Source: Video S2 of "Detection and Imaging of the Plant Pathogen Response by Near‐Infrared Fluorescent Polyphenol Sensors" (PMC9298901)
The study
The authors make sensors for plant polyphenols (defence chemicals) from carbon nanotubes coated with PEG-phospholipid, which fluoresce in the near infrared and dim when they bind polyphenols. They embed them in agar, lay soybean (Glycine max) seedlings on top, and image the agar remotely with a stand-off camera.

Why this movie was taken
Videos S1 and S2 cover seedlings given a pathogen-derived elicitor (a Phytophthora sojae cell wall glucan) at the embryonic root, or the respective control. By the order in the text this is probably the control (the paper uses both wounding plus water and no wounding), but no label confirms the treatment; a ratiometric recording (Video S3) cannot be fully excluded. Colour shows sensor signal in the agar, probably relative to the start (I/I0); no colour scale is shown. Root tissue is overlaid in black. The printed clock runs from 00:00 to 10:00, taken as hours:minutes; 21 frames, about 30 min apart. No scale bar.

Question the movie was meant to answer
Does the sensor signal in the agar around the root change over time, and if so where and when?

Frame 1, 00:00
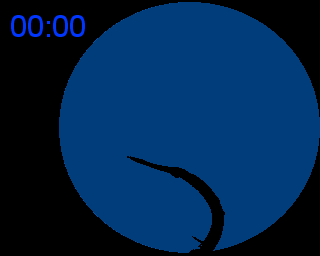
A soybean seedling's embryonic root lies on agar that acts as a chemical detector: nanotubes coated with PEG-phospholipid fluoresce in the near infrared and dim where polyphenols bind. The root arches in from the dish edge, where the rest of the seedling presumably lies, and tapers to a thin end that is probably the growing tip.

Soybean roots are known to exude isoflavones such as daidzein and genistein even when healthy, partly as signals to rhizobia. Injury can spill stored phenolics from broken cells. Glucan from the *Phytophthora sojae* wall additionally switches on phenylpropanoid genes and, over hours, production of glyceollin phytoalexins. If this is the control, it asks how much polyphenol reaches the agar without that elicitor, through basal exudation or, if the root was wounded, leakage. Molecules this small should diffuse only millimetres over ten hours, so release should appear first as a dim zone hugging its source.

At 00:00 the sensor reads the same everywhere, right up to the root surface, with no halo at the tip or along the flanks. If the signal is I/I0, this evenness is built in: it sets the baseline and cannot show that the agar is free of polyphenols. No wound is recognisable in the root's silhouette.

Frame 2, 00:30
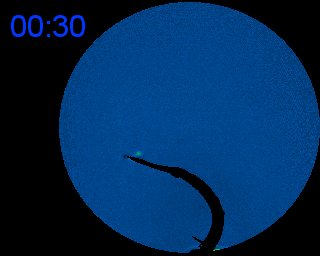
The agar shows no continuous polyphenol halo around the root after half an hour. Instead, a small patch of sensor beside the root, just behind its tip, has changed sharply, and a dark fleck lies just ahead of the tip. The rest of the root's flanks show little more than the agar's background.

Polyphenols leaking or being exuded near the tip could make so compact a patch, since half an hour allows only short-range diffusion. However, it lies on one side of the root, and without a colour scale I can't say whether the sensor dimmed or brightened there. Slight root movement could also do it: an elongating or bending tip would cover fresh agar and change the optics beside it. The fleck fits this, as does the narrow changed strip where the root meets the dish edge.

The sensor has also shifted faintly across most of the agar, far beyond diffusion range from the root, so that is probably sensor or illumination drift.

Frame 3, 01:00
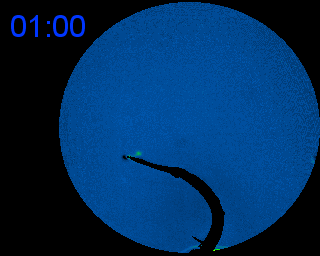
The root still shows no clear polyphenol halo after an hour, and the strong changes stay at its tip and where it meets the dish edge. The patch behind the tip has kept nearly the same size, apart from a thin extension toward the tip. Small phenolics released continuously there should have spread outward in half an hour, so a local optical change from a shifted root now looks more likely than leakage, though a small, strongly bound release remains possible.

The fleck ahead of the tip has darkened, with a changed point just behind it. The root overlay is fixed, so the tip has probably elongated or bent slightly past its starting outline, by about a third of an older-root width.

The agar on both sides of the root's bend looks faintly darker than its surroundings, but it has not darkened since the start. The sensor has shifted lighter across the whole dish, and the flanks of the older root have simply shifted less. Something spreading slowly from the older root could hold them back, yet uneven drift would look the same, so this is only a candidate signal. The thin arcs lengthening along the dish edge may reflect movement of the root base or agar.

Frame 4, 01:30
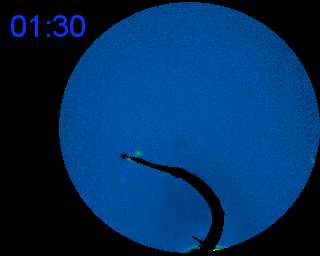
The root tip is probably still elongating and bending slightly. The dark fleck ahead of it has grown and shifted toward the side bearing the isolated patch, while a thin changed strip now lies along the opposite flank. A moving tip would change the signal one way where it covers agar and the other way where it uncovers agar. The strip on the patch side at 01:00 has gone, so it was probably a movement effect rather than material spreading from the patch, which remains compact.

This pairing does not settle which direction means a dimmer sensor. Tissue that blocks the agar's glow would make darker mean dimmer, whereas tissue that sends back more near-infrared light than the agar would reverse it. In the companion recording drawn with the same colours, a zone spreading from the root's flanks goes lighter, and elicited soybean roots are reported to dim this sensor (PMC9313876). If that root is the elicited one, lighter probably means dimmer.

The diffuse zones on both sides of the older root's bend stand out a little more, only because the rest of the agar keeps shifting lighter while they barely move. They are therefore not yet evidence of release.

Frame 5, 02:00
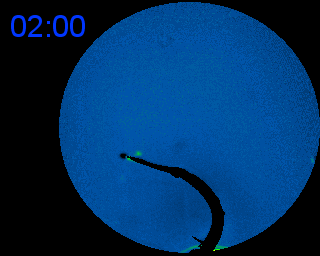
The root tip is probably still creeping forward: the dark fleck ahead of it reaches slightly farther out, and the changed strip on the opposite flank brightens. Both fit a slowly elongating, bending tip covering and uncovering agar. The patch behind the tip again stays compact, which argues further against a steady outflow of freely diffusing phenolics there.

The sensor still shows no sharp halo. The broad darker zones on both sides of the older root's bend are a little more distinct, but their own signal has hardly changed. The contrast comes from the rest of the agar, which keeps shifting lighter, most strongly beyond the tip and toward the middle of the dish, where diffusing polyphenols could hardly have arrived in two hours. That wide shift probably reflects drying, temperature or lighting. At the root base the agar on both flanks is also becoming faintly lighter, and there a substance from the root could contribute.

A small darker smudge lies in open agar, separated from the root, and faint lighter patches have appeared well away from the tip on the concave side. Uneven agar or a water film can therefore probably mimic weak release.

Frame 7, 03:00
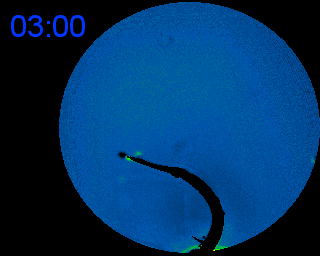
The root base, where the older root meets the dish edge, is now the most active site. A diffuse zone has become clear in the agar on both its flanks, strongest at the root surface and fading outward, as a substance diffusing from the root would. It shifts lighter. If lighter means a dimmer sensor, as the companion recording with its root-hugging lighter zone suggests, phenolics leaking or exuded from the base are a real candidate. If darker means dimmer, local wetting or root movement is likelier. Distant agar is lightening too, so drift supplies part of the change. A new dark point beside the thin projection at the base lies against the root's flank and could be root movement or the start of a side root.

The zones beside the bend have kept almost the same signal since 02:00 and look darker mainly because their surroundings keep lightening. They lend little support to release. The tip fleck has edged out to about three quarters of an older-root width, while the patch behind it remains compact, consistent with continued slow elongation.

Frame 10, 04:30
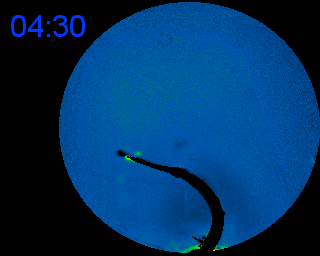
The root gives no stronger case for polyphenol release at 04:30, because most of what has changed since 04:00 is a dip across nearly the whole dish. The agar lightened until about 03:30 to 04:00, then fell back together beside the bend, near the dish edges, far from the root and at the root base. No substance diffusing from the root could act on all these places within half an hour, so lighting, temperature or moisture is the likely cause.

The zones beside the bend look clearly darker than at 03:00, but agar elsewhere near the dish edge fell by a similar amount. They remain close to their starting level, mostly slightly above it, while the rest of the agar sits well above. The detached smudge in open agar fell as well.

The diffuse zone at the root base strengthened until 04:00 and faded with the same dip. It is still lighter at the root surface than farther out, so a root-linked contribution survives, though much of its timing is drift. The tip fleck has crept to nearly one older-root width beyond the starting outline, consistent with continued slow growth or bending.

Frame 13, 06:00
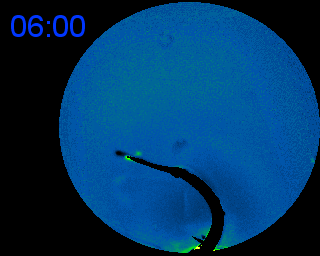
The root base has become the clearest root-linked response. After the dip at 04:30 its diffuse zone grew lighter on both flanks and is strongest at 06:00, rising faster than the distant agar and most steeply right at the root surface on the concave side. Something from the root probably adds to the drift. Leaked or exuded phenolics could do this if lighter means a dimmer sensor; otherwise wetting or movement is likelier. A small, very sharp spot that appears beside the base at 06:00 suggests that tissue has shifted there too.

The zones flanking the older root keep about the same depth and reach, which does not fit steady release from that part of the root.

The root is probably also shifting on the agar as it grows. By 05:30 a thin changed strip lines the outer edge where the bend passes into the thinner, younger part. It has the same sign as the strip at the tip, so it probably marks agar uncovered as the root pulls slightly sideways. The fleck ahead of the tip has crept only a little farther, to about one older-root width. Inside the curve, the separate lighter patches are joining into a faint arc well away from the root.

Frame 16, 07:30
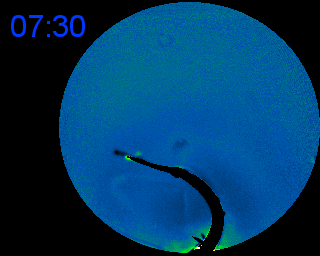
The root base keeps producing the strongest response, and it has widened on both flanks. It still fades smoothly away from the root, the pattern expected of a diffusing substance. Whether that is phenolics dimming the sensor or only water depends on what lighter means. The dark mark beside the projection has lengthened away from the root's flank, so a side root may be emerging there, although displaced tissue or a shadow could look alike.

The agar around the thinner root and beside the tip has darkened slightly, while agar at the far side of the dish has lightened. The deepest zones still flank the older root, but they sit only just above their starting level and have not deepened since 06:00. A lighter arc, now sharp, bounds the area inside the curve. Free diffusion should not leave such an edge, so a water film or uneven agar probably contributes, and the broad gradient across the dish could be drift.

The fleck ahead of the tip has crept only slightly farther out since 04:30, while the patch behind it has faded a little. Growth therefore probably continues slowly, and the patch still does not behave like an active source.

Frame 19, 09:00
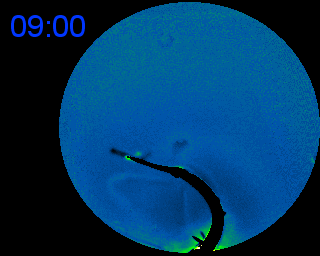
The root tip has probably sped up: the dark mark ahead of it advanced about 0.3 of an older-root width since 07:30, more than in the three hours before. It now forms a streak continuing the root's line, darkest at its leading end. The strip on its opposite flank persists but is weakening.

A new, short dark streak runs obliquely from the root just behind the isolated patch. It appears by 08:00 and has since swung toward the root's own line while lengthening slightly. A diffusing release of phenolics should not pivot, so a thin attached structure, displaced tissue or a moving film edge suits it better. It is probably too near the tip for a lateral root.

The agar inside the curve has darkened, but distant agar has slipped the same way by about two thirds as much, so general drift explains most of this. The lighter arc bounding it has moved a little outward, as a spreading water film would. The response at the root base rose further until about 08:30 and is now nearly level even though the surrounding agar is falling. A root-linked source there is thus still holding up its local contrast, whether it supplies phenolics or water.

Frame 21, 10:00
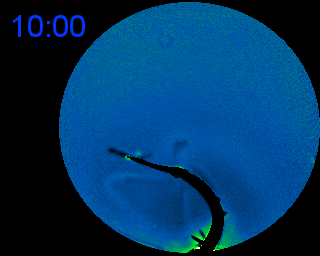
The tip is probably still growing. The streak ahead of it has lengthened again, putting its end about 1.6 older-root widths beyond the starting outline after ten hours, with faster advance in the last two and a half. At the base, the dark mark beside the thin projection is longer and more distinct, and the projection itself looks thicker and longer. Slender marks lengthening from the flank could be emerging lateral roots, which in soybean usually form first near the base; movement or shadow remains possible. The oblique streak behind the tip has swung further toward the root.

The agar inside the curve has darkened and, in the last hour, has slipped below its starting level for the first time. The outer bend is still above its start. Mid-dish agar has darkened too, so drift explains part of this, and the lighter arc has again moved outward.

Over the whole recording the strongest root-linked change is the diffuse lighter zone at the base, which grew for hours and then levelled off. The bend mostly just failed to follow the dish-wide lightening. Leakage or basal exudation could cause the base zone if lighter means a dimmer sensor; if darker means dimmer, only the late change inside the curve would suit release. Without a colour scale or confirmed treatment, the movie cannot decide between these.

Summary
The agar acts as a chemical detector: PEG-phospholipid-coated nanotubes dim where they bind polyphenols, so exudation or leakage from the soybean root should leave a spreading, root-centred zone. At 00:00 the signal is uniform, as expected if each frame is divided by the first. The whole agar then shifts lighter, dips together at 04:30, peaks around 07:00 and slips back, too widely for diffusion from the root. The strongest root-linked change is at the root base: a diffuse lighter zone on both flanks, clear by 03:00, growing from 05:00 to about 08:30, then level. It is strongest at the root surface and fades outward. The flanks of the bend look darker mainly because they do not follow the dish-wide lightening; only inside the curve does the signal fall below its start, after 09:00. The tip probably elongates throughout: a dark mark ahead of the fixed root outline appears by 00:30 and by 10:00 reaches about 1.6 older-root widths beyond it.

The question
The movie answers this partly. The signal does change around the root: a spreading lighter zone at the base (03:00, 06:00 and 09:00), a relative lag beside the bend (01:00 onward), and small, sharp changes at the tip from 00:30 that mostly fit growth. Whether any of this is polyphenol depends on which direction means a dimmer sensor, and no scale is shown. In the companion recording with the same colours, a much larger lighter zone spreads from the middle of the root for ten hours, and elicited roots are reported to dim this sensor (PMC9313876). If that root is the elicited one, lighter probably means dimmer, and the base is the likeliest site of release here. The dark tip and side roots would then have to send back more near-infrared light than the agar; if they instead block it, darker means dimmer and the base zone is more likely wetting. The weaker, base-confined response would suit a control, but cannot identify one.

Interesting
1. The base may be a local source of phenolics. Its zone lies on both flanks, fades with distance and holds up while the surrounding agar slips back (09:00). Confidence is low to moderate, because wetting or a shifting root could contribute and the sign is unconfirmed. Test with an inert root-shaped object, a polyphenol-insensitive reference nanotube, and mass spectrometry of agar punched at the base, bend and tip.

2. The base may be producing lateral roots. A dark point beside the existing projection (03:00) lengthens away from the root's flank into a slender mark (07:30, 10:00), and side roots look similarly dark in the companion recording. Confidence is moderate, because a shadow could look alike. If real, emergence through the outer tissues might itself spill phenolics into the base zone. Bright-field imaging and cleared-root sections would show primordia.

3. The tip advances only about 1.6 older-root widths in ten hours, slowing between 04:30 and 07:30 and then speeding up. Soybean roots in unstressed solution culture elongate about 2 mm per hour (PMC5742621), so this is probably much slower. Injury, drying or agar contact could be the cause. Confidence is moderate that growth is slow, low about the cause, and there is no scale bar. Compare calibrated growth in wounded, unwounded and elicited roots, alongside exudation.

